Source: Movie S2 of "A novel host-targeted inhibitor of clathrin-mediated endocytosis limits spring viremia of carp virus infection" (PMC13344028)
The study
The authors work with spring viremia of carp virus (SVCV), an enveloped fish rhabdovirus, and EPC cells, a fathead minnow cell line. They test whether and how cryptotanshinone (CPT), a plant-derived compound, affects infection, using assays of virus attachment, internalization and replication as well as tracking of labeled particles.

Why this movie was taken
It belongs to the experiment in which the virus, rather than the cells, was exposed to CPT. Purified SVCV was incubated with CPT (16 µM, 25°C, up to 4 h; the exact time for this movie is not given), excess compound was removed, and the particles were put on live EPC cells. A companion movie shows DMSO-treated virus. Red is DiD, a dye labeling the virus particles; the grey image appears to be transmitted light showing the cells. Single-panel confocal time-lapse at 25°C; the methods give one image every 3 s for up to 10 min. The file has 35 frames, with no printed clock or scale bar.

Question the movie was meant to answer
How do individual CPT-preincubated virus particles move, and where are they relative to the cell over time?

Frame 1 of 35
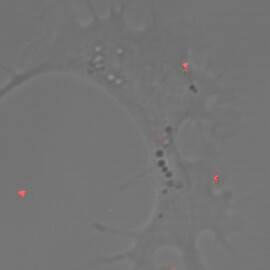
The system is an enveloped rhabdovirus meeting its host cell. SVCV carries its RNA genome inside a lipid envelope studded with G glycoprotein. In rhabdoviruses generally, G binds the cell surface, the cell takes the virion up by endocytosis, and endosomal acid triggers G to fuse the envelope with the endosome membrane. DiD sits in that envelope lipid, so it reports where labelled particles are, but not whether they remain infectious. Because the virus rather than the cell met CPT, a change in behaviour would point to the particle itself, perhaps its G or its membrane, though only comparison with DMSO-treated virus could show that.

The EPC cell appears spread, with granular cytoplasm containing round refractile bodies, probably lipid droplets or vesicles. Its smooth concave margin borders a featureless area, which I read as cell-free because thin processes reach into it. One bright DiD particle lies in that space, well away from the margin, while two others overlie or adjoin the cellular region to the other side. Fainter spots are probably out-of-focus or weakly labelled particles. Each bright spot could be one virion or a small clump, since virions are smaller than the resolution limit. One still image cannot separate bound, internalized and merely overlying particles; their motion must help.

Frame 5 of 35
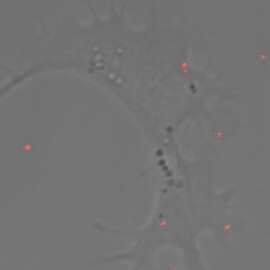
Most of the CPT-treated particles are behaving as free virions in the medium, while one is held at the cell. A rhabdovirus-sized particle should diffuse several micrometres in water during a 3 s interval and easily leave a thin confocal section, so these DiD spots appear and vanish with few traceable paths. Bright particles come close to the concave cell margin, and one overlies it, but each has left its place by the next image. These could be failed contacts or simply particles passing above or below the edge.

Particles over the cell are no more settled: one of the original two is gone within two frames, and new ones have appeared, so overlap alone does not mean entry. The other original particle barely moves beside the small dark bodies, as expected if it is tethered to the membrane, trapped in an endosome or stuck to the substrate. Much weaker signals stay in place on the upper concave margin, at a small dark body just inside the lower margin and at the bottom edge of the field; these could be dim bound virus or autofluorescence. The cell itself hardly changes, and no directed inward transport is visible yet.

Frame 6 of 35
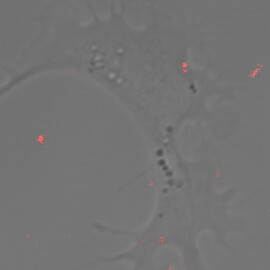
The split between mobile and held particles persists: one CPT-treated particle stays put at the cell while the others keep wandering, as free diffusion predicts. The particle beside the paired dark bodies keeps its position through another interval, which strengthens the case for confinement. It still makes no inward run, so a membrane tether, a stationary endosome and adhesion to the substrate all remain possible.

In the cell-free space, the bright particle now lies somewhat closer to the margin, if it is the same one. A single step in that direction needs no attraction to the cell. Over the cellular side, two bright particles have left the focal plane or moved away, and a far one is drawn out into a streak, probably because it moved while being scanned.

The weak DiD spot on the upper concave margin remains in this image, so it is not a passer-by; it could be a dim bound virion or cell autofluorescence.

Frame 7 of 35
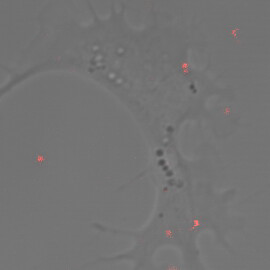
The particles still split into wandering and held ones, and the wanderers behave as free diffusion predicts. The bright particle in the cell-free space, if it is the same one, moves roughly alongside the cell and farther from its upper concave margin. Its earlier approach therefore looks like one step of a random walk rather than attraction to the cell.

The held particle beside the paired dark bodies hardly shifts and keeps its two-lobed form. That may mean two virions on one membrane patch or in one endosome, or a small clump, but it still makes no inward run.

A faint DiD spot just outside the lower concave margin is gone, while the weak signal at the small dark body just inside is brighter again. That signal was already there in earlier images, so its return is no sign that the outside particle crossed the edge; a fixed dim source going in and out of detection explains it. Elsewhere, bright spots have appeared and the streaked one has gone, probably particles changing focus or position, while the cell itself looks almost unchanged.

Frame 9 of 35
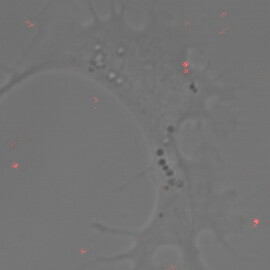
The CPT-treated virus remains mostly unbound, with a few particles held. The bright particle in the cell-free space, if it is the same one, takes two successive steps away from the concave margin. Two steps do not establish direction, since diffusion or slight flow would give the same path. Other particles appear in that space, while both bright ones over the lower part of the cell are gone within one interval. Near the lower margin, another is visible only briefly. These were probably passing over the cell or touching it too weakly to stay.

The two-lobed particle near the paired dark bodies is still confined, with no inward run. The faint DiD signal just inside the lower margin stays with its small dark body, making chance passage overhead less likely. It could be a virion in an endosome, one bound to the membrane there, or autofluorescence from the body itself. A weak fixed spot at the bottom edge of the field also persists, so more than one site may hold particles.

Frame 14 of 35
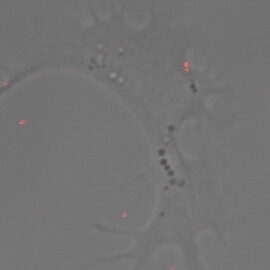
CPT-treated virions reach the cell edge but mostly fail to stay, as expected for random encounters with weak or no binding. The clearest case is at the lower concave margin: a DiD particle overlies the edge in two successive images, shifting about one dark-body width along it, then a bright one lies clearly out in the medium. If it is the same particle, it touched or hovered there for a few seconds and escaped. Another lingers near the tip of a thin process for two images and is lost, by release or by leaving focus.

The lone particle followed earlier in the cell-free space drifted to the edge of the field and vanished, so the bright one there now cannot be assumed to be the same. A new particle overlies the far upper margin, too recent to call bound.

The two-lobed particle has now been confined for about 39 s, without an inward run. The faint signals at the small dark body and bottom edge also persist, so they are local, though autofluorescence is still possible.

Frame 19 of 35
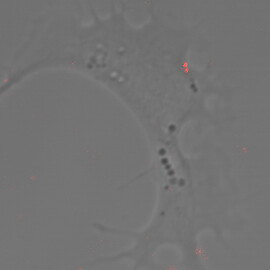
The cell's processes meet passing virions, but none of the new arrivals is clearly captured. One DiD particle is drawn out along the thin process and is gone an interval later. The thicker process below it is visited for longer: a particle overlies its tip, two flank its shaft 3 s later, a bright one lies close beside the shaft in the next image, and then it is bare. One virion touching repeatedly and several passers-by fit equally well. Particles over the upper cell also come and go within about two images. The far-margin particle is lost for several images before a signal returns near the same place, so it may be loosely held, moving in and out of focus, or replaced.

The two-lobed particle has now stayed put for about 54 s with little change in its lobes and no inward run. The faint DiD signal keeps company with its small dark body; it is too weak for a place on or beside the body to be told apart, so a virion, an endosome and autofluorescence all stay open. A refractile vesicle nearby has faded, and the concave margin and the bodies behind it are slowly drawing back from the cell-free space, so the cell is moving on this timescale.

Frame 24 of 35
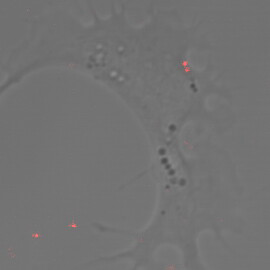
CPT-treated virions still roam mostly in the medium, and they show that a brief pause is no proof of binding. One bright DiD particle in the cell-free space hardly moves over one interval, with no cell margin beside it, and is then no longer clearly traceable. Another apparently takes short, reversing steps through three images before fading, and two bright particles now lie in that area. Diffusion through the focal plane fits, so the earlier two-image "lingering" at cell processes is weak evidence for contact. The far-margin particle has vanished for five images, which argues against firm capture.

The two-lobed particle has held its place for about 69 s, but its lobes now show as two distinct spots. This favours two particles sharing a membrane patch or endosome, although rotation of a clump remains possible. Two others appear near it and are gone within one interval. Faint signals persist by the small dark body, the upper concave margin and the base of the thicker process, possibly dim held virions, with no inward run.

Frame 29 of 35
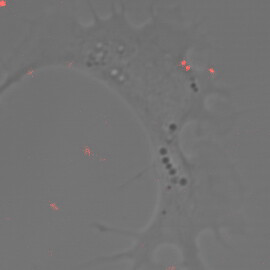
CPT-treated virions keep meeting the cell without a new capture, and the thick process gives the best-resolved encounter so far. A DiD particle appears just off its tip, one lies at the tip 3 s later, then one lies just below it, and the next image shows the process bare. This could be one virion touching and escaping, or successive passers-by, since a second particle was also beneath the tip. Meanwhile, a particle in open medium, if it is the same one, can be followed through three images by short steps as it brightens and then dims, so staying near one place for a few images needs no receptor binding. New signals on the upper concave margin and beside the two-lobed pair are too recent to call bound.

The pair has now held its place for about 84 s. Its two spots stay a constant short distance apart while the line joining them swings by about 20° during this interval, favouring a shared anchor or compartment over independent wandering; still no inward run. The faint signal stays with its small dark body.

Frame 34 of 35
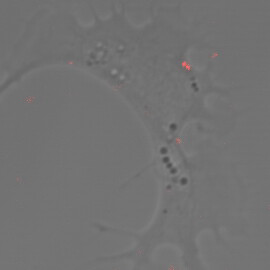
The thick process meets another CPT-treated virion without keeping it. A bright DiD particle lies below the process, appears closer 3 s later, and then overlies the shaft nearer the cell body, but the next image shows the process bare. The path recalls viruses that surf along filopodia, but the last step, over three dark-body widths in 3 s, is far too fast. In HeLa cells papillomavirus particles surf at about 2 µm/min [PMC2518865], roughly 0.1 µm per interval, and this step must exceed that because the dark bodies are resolved by light. Diffusion past the process is the better reading.

Beside the pair, the earlier neighbour is gone within one interval. A later arrival leaves just as quickly, perhaps to a spot farther out, so this site does not readily capture passers-by. The pair itself has stayed put for about 99 s, with its spots closer again. Its place near the outer cell edge favours a membrane tether or peripheral endosome, though substrate adhesion remains possible.

On the upper concave margin, one signal vanishes at once while the weak one recurs in place, as a dim bound virion or autofluorescence would. No inward run is visible.

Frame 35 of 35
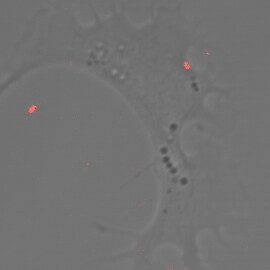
The movie ends as it ran: most CPT-treated virions roam the medium, and only the pair is convincingly held. In the cell-free space, a dim, diffuse DiD particle is replaced a short step away by a bright, compact one. If it is the same particle, it mainly rose or sank into focus, so losses at the cell edge need not mean release. A second virion could also have arrived.

The pair keeps its place after about 102 s, its spots now merged into one compact signal, as rotation or closer packing within a shared anchor or clump would give. The particle just outside it may have stepped nearer, but has not joined it. A signal at the cell's outer edge, near the row of dark bodies, is gone. The faint signal now overlies its small dark body, leaving endosome and autofluorescence open.

No inward run was seen, but under two minutes is short for entry, and only DMSO-treated virus can show whether CPT is responsible.

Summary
SVCV carries its genome inside a lipid envelope bearing G glycoprotein. In rhabdoviruses generally, G mediates attachment, endocytosis follows, and endosomal acid triggers fusion [PMC3280520]. DiD in the envelope reports particle position, not infectivity. With frames 3 s apart, the movie covers about 102 s. Throughout, most CPT-treated virions roamed the medium as diffusion predicts, appearing and vanishing as they changed position or focus. Several reached the cell edge, at the lower margin at about 33–36 s and at or near the thick process at about 42–48, 72–78 and 87–93 s, but none clearly stayed. One two-lobed particle was held near the outer cell edge from start to finish, so its arrival was not recorded. It slowly turned without an inward run. Weak signals recurred on the upper concave margin, at a small dark body and at the bottom of the field; these may be dim virions or autofluorescence. Meanwhile the cell's concave margin slowly receded, taking the bodies behind it along.

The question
Partly answered. Most bright CPT-preincubated particles move freely, in the cell-free space or overlying the cell, and can rarely be followed beyond a few frames. Visits to the edge or processes last one to three images (frames 12–13, 15–17, 25–27 and 30–32), and particles in open medium can be followed about as long (frames 20–22 and 27–29), so they do not prove binding. Only the two-lobed particle is convincingly confined (frames 1–35). No particle visibly travels inward. In the companion DMSO movie two particles can be followed through all 35 images, and both end nearer the cell's granules than they began while the granules barely move. That contrast fits impaired capture or uptake after CPT, but it rests on one field each with different cells, and approach in one optical plane is not proof of entry. The single plane cannot separate surface from interior, and 3 s sampling loses fast particles. The short recording leaves slower entry possible: for the related rhabdovirus VSV, virus-containing coated pits alone last about 110 s [PMC2667253].

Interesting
1. The upper concave margin retreats by nearly one dark-body width, and its weak DiD signal moves with it (frames 5, 14, 24, 35). That suggests a cell-attached virion or autofluorescent structure rather than debris on the glass. I am fairly sure of the shared movement, unsure of its identity. Imaging unlabelled cells and labelling G or N protein would test it.

2. The held pair keeps its two spots close together while the line joining them swings by roughly 40°, and it ends as one compact signal (frames 14, 24, 29, 35). It hardly moves while bodies behind the concave margin shift by more than half their width, so its anchor is in the steadier outer edge or on the substrate. Two virions may share a membrane patch or endosome, or a clump may rotate on one anchor. I am confident that it reorients, but not why. Faster z-stacks with membrane and Rab5 markers, plus electron microscopy of the virus preparation for clumping, would help.

3. A faint signal stays with one small dark body in most images as both shift with the cytoplasm (frames 1–35), while five other dark bodies lack it. It is therefore not a general glow of such bodies, but it could be a virion in an endosome or autofluorescence of that one body. Confidence in its identity is low, since the signal is near noise. Virus-free controls, endosome and lipid-droplet dyes, and a pH-sensitive virus label would distinguish these.

